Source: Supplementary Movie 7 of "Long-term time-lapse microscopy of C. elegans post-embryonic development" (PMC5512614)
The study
The authors confine single C. elegans larvae, free to move and feed, in small hydrogel chambers with bacteria. They use fast imaging to follow cells inside each animal from hatching to adulthood.

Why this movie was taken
It tests whether gene expression can be followed in single cells. The animal carries heIs63 [wrt-2p::H2B::GFP, wrt-2p::PH::GFP]; no other mutation is mentioned. The wrt-2 promoter drives GFP in seam cells (a row of epidermal cells on each side of the body), targeted to the nucleus (H2B) and the membrane (PH). GFP is shown in grey. Four stacked panels show seam cells V1, V2, V3 and V4, top to bottom; which descendant is shown after a division is not stated. L or R gives the body side of the cells shown; it can change when the animal flips over. The printed clock is hours after hatching, from 0 h to 40 h. Chambers were imaged every 20 min at 22 °C. Scale bar 5 µm.

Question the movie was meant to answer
How does the wrt-2 reporter signal in individual seam cells behave over larval development, and how do the four cells compare?

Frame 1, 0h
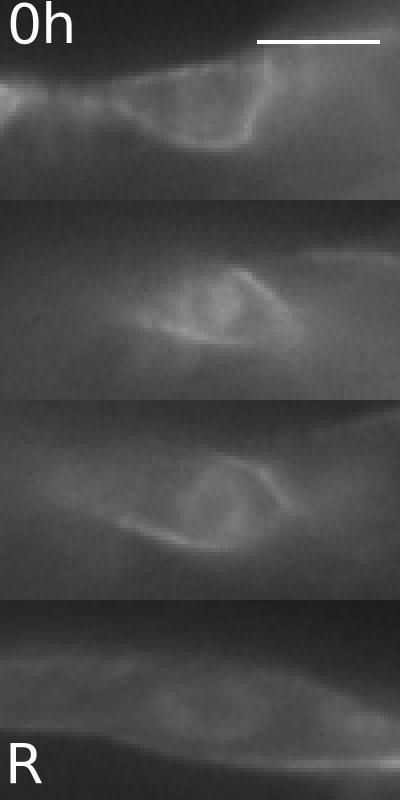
The seam cells are stem-like epidermal cells set in a row along each flank of the larva, surrounded by the hyp7 syncytium. In other work, V1–V4 divide asymmetrically in each larval stage, with one daughter usually fusing with hyp7 while the other stays seam; an extra symmetric division in L2 enlarges the row. Seam cells also help build the cuticle, which is replaced at each of four moults. wrt-2 encodes a Hedgehog-related protein, and many such epidermal genes are transcribed in pulses tied to the moulting cycle. The experiment asks whether single seam cells show such pulses and whether V1–V4 keep the same time. Because GFP persists after transcription stops, the signal will report promoter activity with a lag, and turnover, division and growth will also lower it.

At hatching, all four right-side cells appear undivided and express the reporter only modestly. PH::GFP outlines tapered V1, V2 and V3, while H2B::GFP marks a round nucleus most clearly in V2 and V3. V4 is blurred, probably because it lies partly out of focus, so its weak signal need not mean lower expression. The faint GFP probably remains from embryonic expression, though one frame cannot exclude ongoing transcription.

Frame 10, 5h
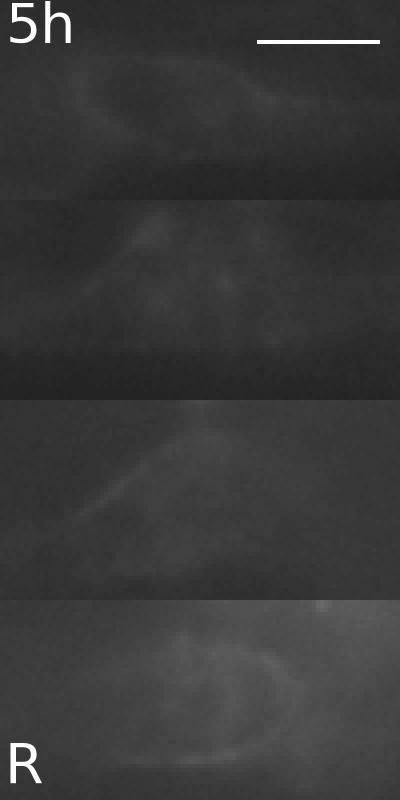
By 5 h all four seam cells carry very little reporter, so wrt-2 promoter output is probably low in early-to-mid L1, with GFP lost faster than it is replaced. PH::GFP leaves only a faint rim on V1 and V4 and fragments of outline on V2 and V3, while H2B::GFP no longer marks a clear nucleus. Histone-bound GFP is usually long-lived, so poor focus probably contributes.

The L1 division most likely happens at 3 h. At first left V2, V3 and V4 each look like one undivided cell, and V4's H2B::GFP is gathered into a compact bright patch. One time point later, on the same side, each is a shorter, rounder cell pressed against a matching partner at an intense PH::GFP junction, as expected of new sisters. No separating chromosomes were caught, so contact between old neighbours is not excluded. V1 still has one large ring-shaped nucleus and no visible partner, so it may divide later.

The cells also brighten between those two left-side views. Their surroundings brighten with them, so focus or illumination explains this better than a burst of expression.

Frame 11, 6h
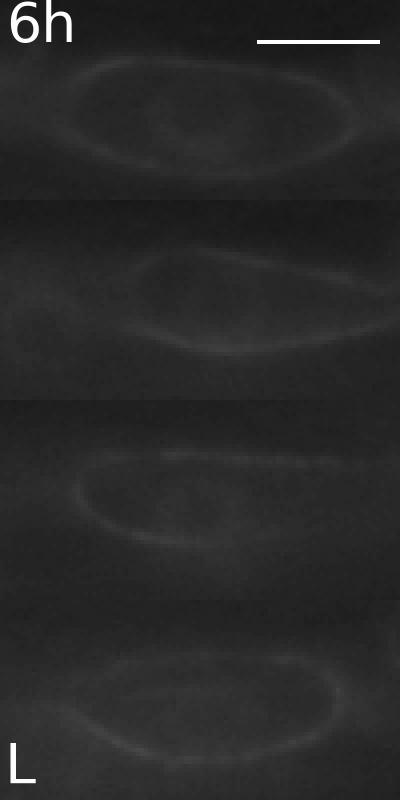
The seam cells are still in a low phase of wrt-2 expression at 6 h, and the evidence is now firmer. The left side, distinctly bright at 3 h, is in view again, so its dimness argues for a real fall in reporter between 3 and 6 h rather than a left–right difference. The surroundings have dimmed by about half, but PH::GFP contrast at the cell borders has fallen two- to fourfold, so weaker illumination probably accounts for only part of it. Defocus is also a weaker explanation, because PH::GFP draws crisp, though faint, borders around V1, V2 and V4 and most of V3. The sharper outlines therefore do not show renewed transcription.

H2B::GFP remains as a weak nuclear haze in V1, and less certainly in V3, so nuclear reporter is low. Loss exceeding synthesis is the likely cause.

V1 and V4 are elongated, smoothly closed cells with no internal border. V4 had a sister-like partner at 3 h and now closes alone, so it is probably a daughter that has separated from its sister; V1's status is still unresolved. All four cells remain similarly low.

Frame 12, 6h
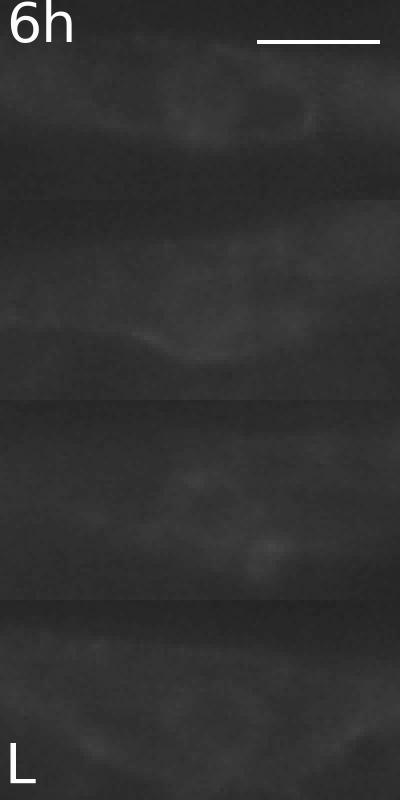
The seam cells appear to remain in the low phase of wrt-2 expression, with no convincing sign that the promoter has switched back on. The animal is slightly brighter overall, but the haze extends beyond the seam cells and neither membrane nor nucleus has gained a matching sharp signal. It is more likely out-of-focus light or tissue autofluorescence than new GFP.

PH::GFP still marks one end of V1 and a stretch of V2's edge, while V3 and V4 have lost their clear outlines. Because both frames fall within the same clock hour and show the left side, a change in the animal's posture or focal depth explains this better than sudden loss of membrane reporter.

V1 keeps a faint, rounded H2B::GFP nucleus, with no condensed chromosome plate or paired daughter nuclei, so it shows no sign of mitosis here. The small bright patch at V3's edge could be a membrane fold or an out-of-plane junction. V3 and V4 are too blurred to judge division, or to rank the four cells' expression.

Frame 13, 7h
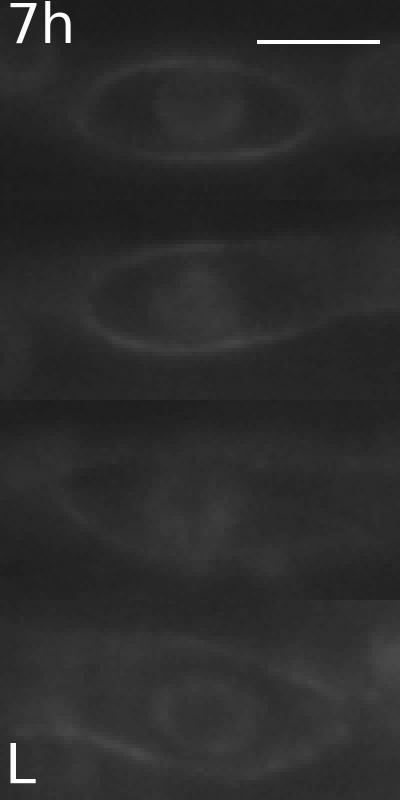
The seam cells are still in the low phase of wrt-2 expression at 7 h. PH::GFP again outlines V1, V2 and V4, but faintly. Their return within about an hour on the same side supports focus or posture, not membrane loss, as the cause of the blur at 6 h. A small restart of transcription is possible, but sharper edges alone don't show it.

H2B::GFP marks one rounded nucleus in each of V1, V2 and V4. V4's has a darker centre, probably the nucleolus, where chromatin is sparse. These three cells are therefore in interphase, with no condensed chromosomes or paired nuclei. V3 is too blurred to judge.

V2 no longer shows the bright partner junction it had at 3 h, and V1 is a closed oval too. In other work, the anterior L1 daughters of V1–V4 fuse with hyp7, about 2–2.5 h after asymmetric divisions in general (PMC6899014), which leaves each posterior daughter briefly apart before the row re-forms. The isolated outlines fit that step, although V1's own division was not seen and fusion itself is not shown. The clear cells remain similarly dim, consistent with a shared low phase.

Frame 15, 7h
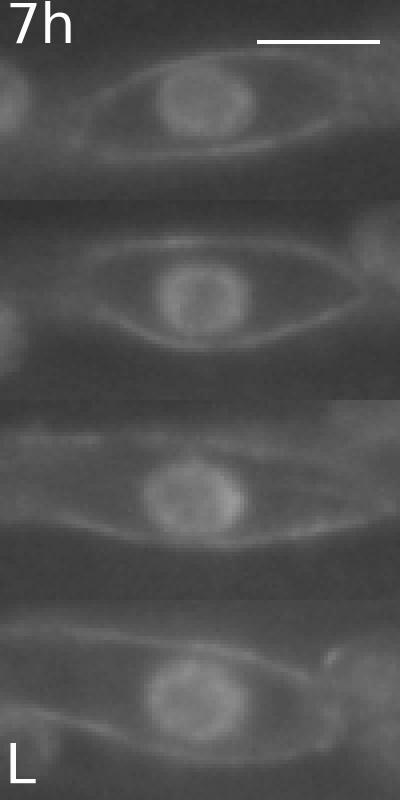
The low phase appears to be ending: all four seam cells carry more reporter, probably because the wrt-2 promoter is switching back on. H2B::GFP now fills a bright, round nucleus in each cell, and PH::GFP borders are stronger too. V1's nucleus had already become more distinct one time point earlier, but most of the rise came within the last 20 min, on the same left side. Surroundings brightened up to about twofold, so better focus or stronger illumination exaggerates this step. Still, the nuclei gained more contrast than the membranes, which uniform brightening alone would not produce. Sustained signal would confirm a pulse, unlike the transient rise at 3 h.

V3 can now be judged: like the others, it is in interphase with a single nucleus. V1 and V2 also have rounded, nucleus-like signals just outside their membranes. About 4 h after sister-like pairs appeared, these are probably anterior daughters that have fused with hyp7 and retain H2B::GFP, though fusion was not seen. The four cells brighten nearly together, suggesting shared timing.

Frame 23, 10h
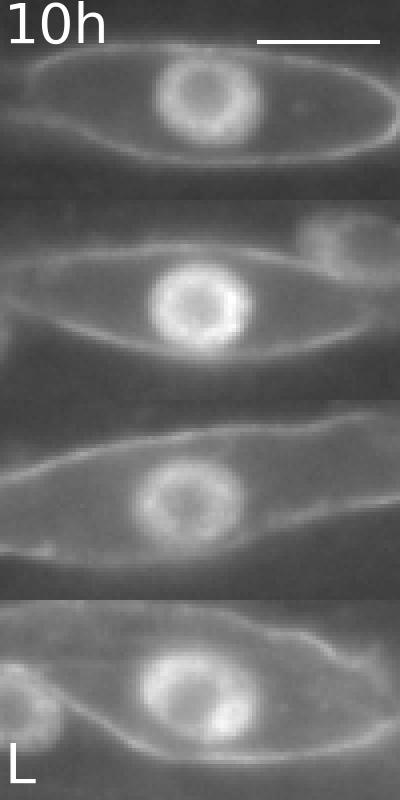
The wrt-2 reporter is accumulating in all four seam cells, which supports a sustained pulse in L1. The climb was uneven: signal dipped early in the 8 h clock hour, rose within that hour, then looked dim on the right side at 9 h. Histone-bound GFP is unlikely to vanish and return so fast, so those dips probably reflect depth or focus. By 10 h both flanks are bright, so the rise is not a left–right difference. V1–V4 rise together, but the brightest cell changes between views, so I would not rank them.

H2B::GFP now forms a ring around a large dark nucleolus in each cell, fitting interphase cells that are growing. V4's lopsided ring probably reflects an off-centre nucleolus, not mitosis.

PH::GFP outlines longer cells than at 7 h, clearest in V1. They may be stretching to re-form the row after the L1 division. Ring-like nuclei beside V2 and V4 lack clear borders of their own, favouring already-fused daughters, although fusion itself was not seen.

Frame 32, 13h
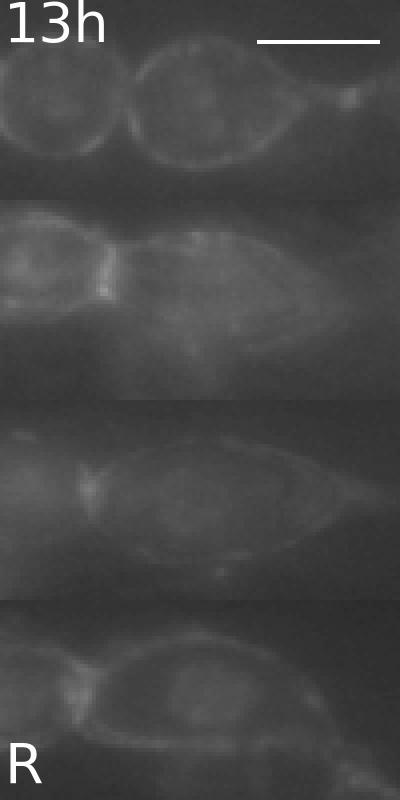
The wrt-2 pulse has peaked and is falling while the seam cells go through a burst of division, probably the double round that marks entry into L2. H2B::GFP was brightest in all four cells early in the 11 h clock hour. Within that hour, left V3 and V4 and right V1 and V2 appeared as shortened cells with small nuclei, each beside a matching partner, as expected of new sisters. By 12 h the right cells had tapered again and mostly held bright neighbour junctions. At 13 h left V2 was in anaphase, with two parallel chromatin plates inside one PH::GFP outline. Right V1 is now rounded against a partner again, suggesting a second division a little under two hours after the first; other work puts about 2 h between the symmetric and asymmetric L2 divisions (PMC6899014). V1–V4 divide close together, not in perfect step.

The fall is clear on the left before the last flip: V1, V3 and V4 lost about 40% between 11 and 13 h. Each mitosis halves H2B::GFP per nucleus, so reduced synthesis and dilution may both contribute. The final drop, in all four cells within 20 min on a flip to the right, is too steep for turnover and mostly reflects depth or focus; the pulse has not necessarily collapsed that far.

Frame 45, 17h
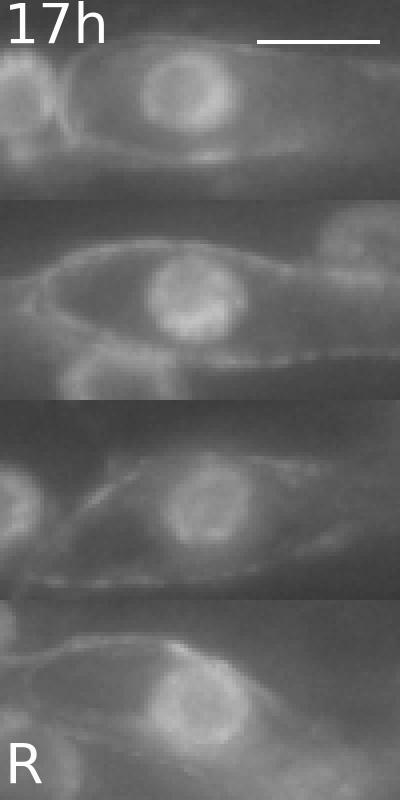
The seam cells have passed through an early-L2 low phase and are now in a second wrt-2 pulse, with all four switching on again within about two hours. Late in the 13 h clock hour the right cells brightened again within 20 min, each tapered against a neighbour at an intense PH::GFP junction, so the deep dim view just before was largely depth or focus. All four right cells appear to be past their second round of division by then. At 14 h the left cells had crisp borders but only faint nuclei, so the trough was real, though depth probably made the right cells look dimmer still through 15 h. By 16 h H2B::GFP had risen on the left, and by 17 h also on the right, ruling out a side difference. These rises start roughly 8–9 h apart, consistent with one pulse per larval stage.

Cell division appears to have finished: V1 and V3 still pressed against partners at 14 h, but all four cells then lengthened, and each now has one round interphase nucleus, so reporter is no longer being halved by mitosis. Nearby ring-like nuclei, clearest beside V2, are probably daughters fused with hyp7, though no fusion was seen. V3 seems slightly dimmer, but V4's swing between 16 and 17 h on the left makes ranking unsafe.

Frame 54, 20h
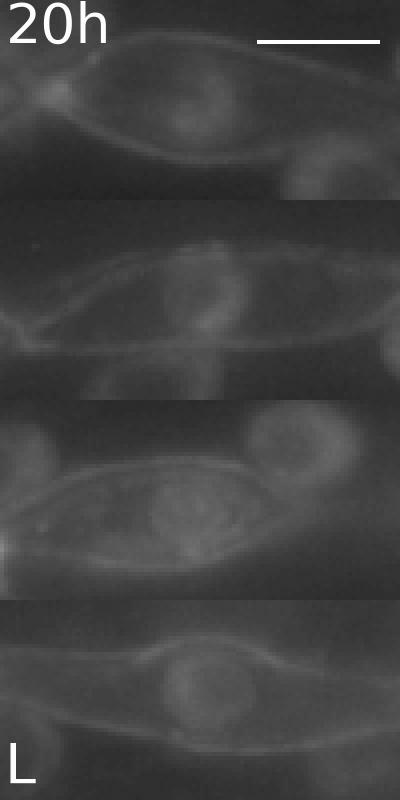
The second wrt-2 pulse has peaked and is ending in all four seam cells as they divide again, probably the L3 division. On the left in the 19 h clock hour, V1 is in mitosis, its H2B::GFP condensed into a bright bar across the cell like a metaphase plate, while V2 and V4 already meet partners at intense PH::GFP junctions and have small nuclei, as new daughters do. V3 is then still one long cell with uneven chromatin. Twenty minutes later V1 and V3 are also short cells beside partners. The four lineages therefore divide within roughly half an hour, with V1 and V3 slightly behind.

H2B::GFP was high through 17–18 h and fading on the right by 19 h, roughly 7 h after the first peak. After division, the left nuclei dim strongly by late 20 h. Mitosis halves the histone reporter per nucleus, and reduced synthesis and turnover probably add to this; the last drop is quick enough that depth also contributes, and V3's swings prevent ranking.

By 20 h the cells are longer, and V3 lies beside a ring-like nucleus without a clear border, which may be a daughter fused with hyp7, though no fusion was seen. Each cell now has one interphase nucleus.

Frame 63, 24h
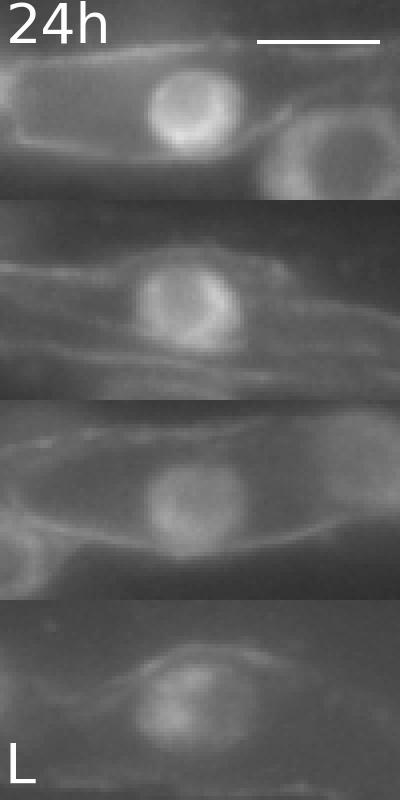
All four seam cells have come through a second trough and are now in the rising part of a third wrt-2 pulse, probably in L3. Left-side reporter was very low at 22 h. Late in the 23 h clock hour H2B::GFP was strong again on that same side, most in V1, and V2–V4 continued to brighten into 24 h, so the flip cannot account for the rise. Right-side signal only fluctuated until earlier in the 23 h hour, placing most of the increase in the last hour or so. Onsets near 7, 16 and 23–24 h are about 9 and then 7–8 h apart, as expected of a clock tied to the larval stage. V1 leads in two successive left views, but one flank cannot separate an earlier start from depth.

The cells kept single interphase nuclei and, from tapered shapes, became longer; V1 now meets its neighbour at a broad PH::GFP-marked end wall, consistent with a re-formed row. The ring-like nuclei beside V1 and, earlier, right V2 are larger than the seam nuclei. In other work, hyp7-fated daughters endoreduplicate, which would fit, though ploidy isn't measured here.

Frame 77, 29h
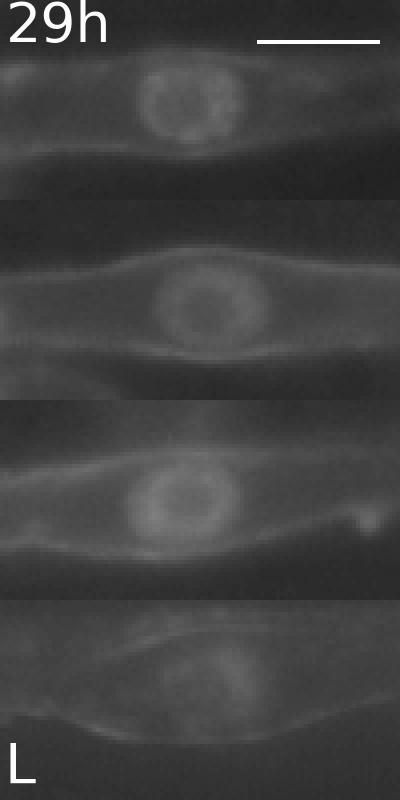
The third wrt-2 pulse has peaked and ended in all four seam cells, and a division, probably the L4 round, falls on its decline. V3 and V4 caught up with V1 and V2 within the 24 h clock hour, so any early lead was brief or due to depth. H2B::GFP was highest around 25–26 h, some 7–8 h after the second peak.

Late in the 26 h clock hour the right side is caught dividing. V1 is in anaphase, with two separated H2B::GFP plates inside one PH::GFP outline. V4 holds a single dense chromatin mass, as at metaphase. V2 and V3 already have small nuclei and meet neighbours at a pinched junction, so they have probably just divided. By 27 h V1 and V4 are also rounded cells against partners at intense junctions. As at 19 h, the lineages divide within about half an hour but not in step.

By 28 h the left cells had lengthened, and by 29 h V2 and V3 nuclei were larger, ringing a dark nucleolus, as in growing interphase cells. Mitosis diluted the reporter at 26–27 h, but it fell further afterwards with no division visible, so low synthesis and turnover probably dominate then, though the dimmer surroundings exaggerate the last drop.

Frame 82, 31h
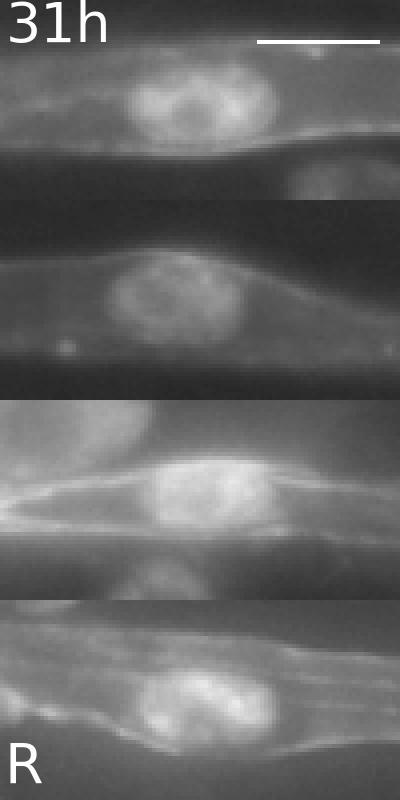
The seam cells are entering a fourth wrt-2 pulse, probably in L4, with no sign of division feeding into it. On the left side, H2B::GFP strengthened in V1 early in the 30 h clock hour, and by 31 h V3 and V4 had clearly followed. V4's brief brightening and fading at 30 h is too fast for histone turnover and probably reflects depth. After the flip, right V1, V3 and V4 are bright too, so the rise involves both flanks, although the brighter surroundings in V3 and V4 exaggerate it. V2 gained least and is dimmest on both sides; it may lag, but depth still prevents firm ranking. Onset near 30 h is about 6–7 h after the third, slightly shorter than earlier spacings.

Each cell keeps one interphase nucleus and a long PH::GFP-marked body, with right V3 narrowing to a pointed junction. The lengthwise membrane lines in right V4 may be folds or overlapping borders; they do not show seam fusion.

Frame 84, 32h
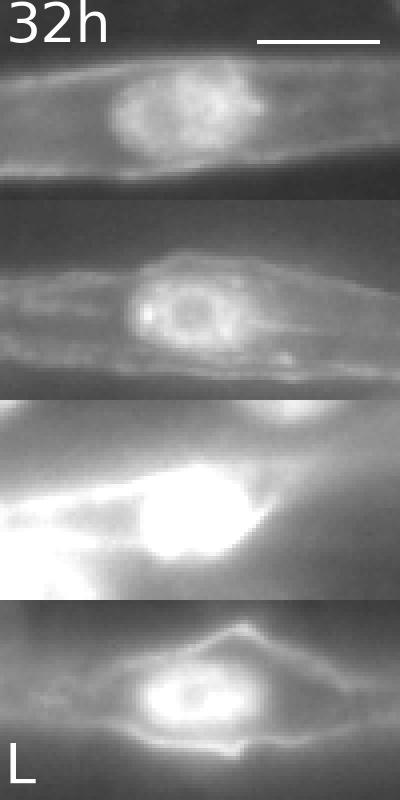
The fourth wrt-2 pulse is still building, and V2 has now joined it. V2 was the dimmest cell on both sides at 31 h, but on the left H2B::GFP now forms a bright ring around its nucleolus. Its lag was therefore probably no more than about an hour, if it was real. V1 stays similarly bright on both flanks.

V3 and V4 brighten steeply within the last 20 min on the same side. V3's nucleus saturates, but so do nearby structures, and the surrounding haze rises too. That is too fast and too widespread for new synthesis alone, so V3 has probably moved closer to the focal plane or the illumination has changed. V4's nucleus gains more than its surroundings, so ongoing expression may contribute, but V3 and V4 cannot be ranked.

V1, V2 and V4 each keep one interphase nucleus; V3 did just before it saturated. V4's PH::GFP outline, now angular and bulging around its nucleus, may reflect posture or tension from neighbours. No division or seam fusion is visible.

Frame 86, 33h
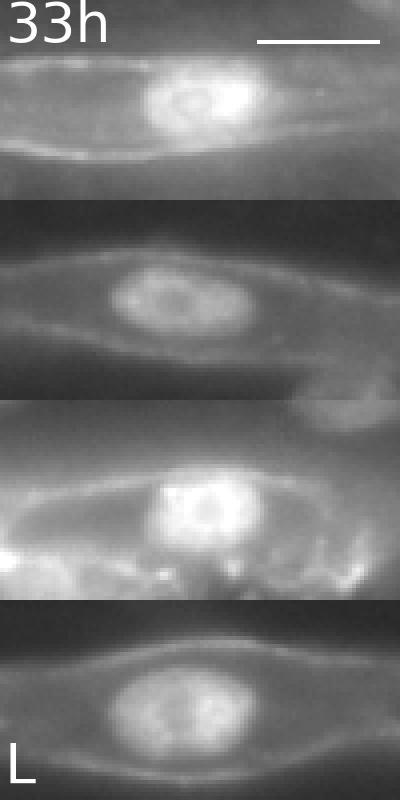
The seam cells remain in the high phase of the fourth wrt-2 pulse, but this interval does not show whether they are still accumulating reporter or have reached a plateau. H2B::GFP falls and then recovers in V1 and V4 between successive time points, fades modestly in V2, and drops from saturation in V3. Such mixed, partly reversible changes on one flank are too fast for histone turnover, so depth or focus probably dominates. V3's surroundings dim with it, supporting the earlier doubt about its sudden brightening; V1 and V3 look brightest, but that is not a reliable ranking.

Every cell keeps one interphase nucleus, with V3's nucleolus visible again. V4's angular PH::GFP border has smoothed into a gentle bulge, favouring a passing change in posture over lasting remodelling. V3's membrane curved around one end of the cell midway through the interval, suggesting a boundary with its neighbour, though a fold is possible. In other work, seam cells fuse in L4 before the ridges of the adult cuticle are patterned (PMC13395344), so fusion could come near this time; none is evident here.

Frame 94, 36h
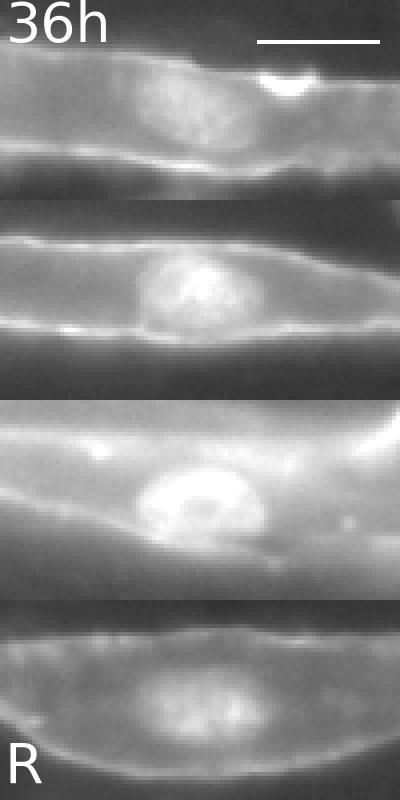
The seam cells stay in the high phase of the fourth wrt-2 pulse through 36 h, with no decline that holds on both flanks. V1 comes closest: its right nucleus goes from saturated at 33 h to patchier and dimmer by 36 h. But the whole cell, not just the nucleus, was overbright at 33 h, and on the left V1 only fluctuates, ending about as bright as it was at 34 h. V4 is essentially level on both sides apart from a brief dip on the left. V2 ends brighter on both sides and V3 remains intense; V2's membrane and V3's surroundings brighten too, so depth or exposure contributes. A broad plateau fits best, in which synthesis roughly balances turnover or the histone reporter is simply slow to disappear.

Every cell keeps one interphase nucleus, so mitosis is not diluting the reporter. PH::GFP persists along long, almost parallel borders in V1 and V2, while V4 still bulges. In other work, seam cells stop dividing and fuse in L4 before adult alae are patterned (PMC13395344). The shapes would fit, but end walls may lie outside this view, so fusion is not shown. V1's intense edge patch may be a membrane fold.

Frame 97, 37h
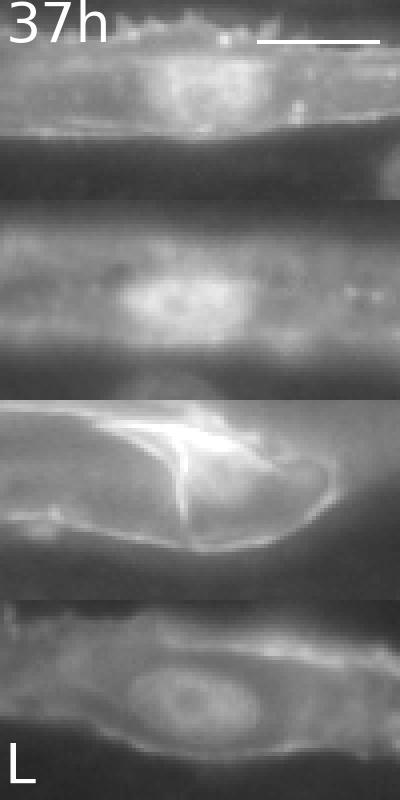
The fourth wrt-2 pulse is near its end but no seam cell yet fades on both flanks. On the right, V2's H2B::GFP weakens and V3's nucleus drops from near saturation within the 36 h clock hour, yet both are bright on the left at 37 h. These changes are too fast for histone turnover, and V3's haze fades too, so focus probably dominates. V1's brief saturation is likewise no new burst. V4 holds its signal on the right and looks dimmer after the flip, also below its own left-side level at 35 h, so it may be starting to fall.

V1 and V2 each keep one interphase nucleus, as does V4, with a clear nucleolus; overlying membrane obscures V3's.

PH::GFP shows V1's border becoming finely spiked, first on the right and then on the left. This may be interdigitation with hyp7 or membrane puckering as the L4 epidermis is remodelled. On the left, V3 has intense converging membranes and a line crossing the cell. These could be folds or an end wall; only a wall would argue that fusion is incomplete, so seam fusion remains unresolved.

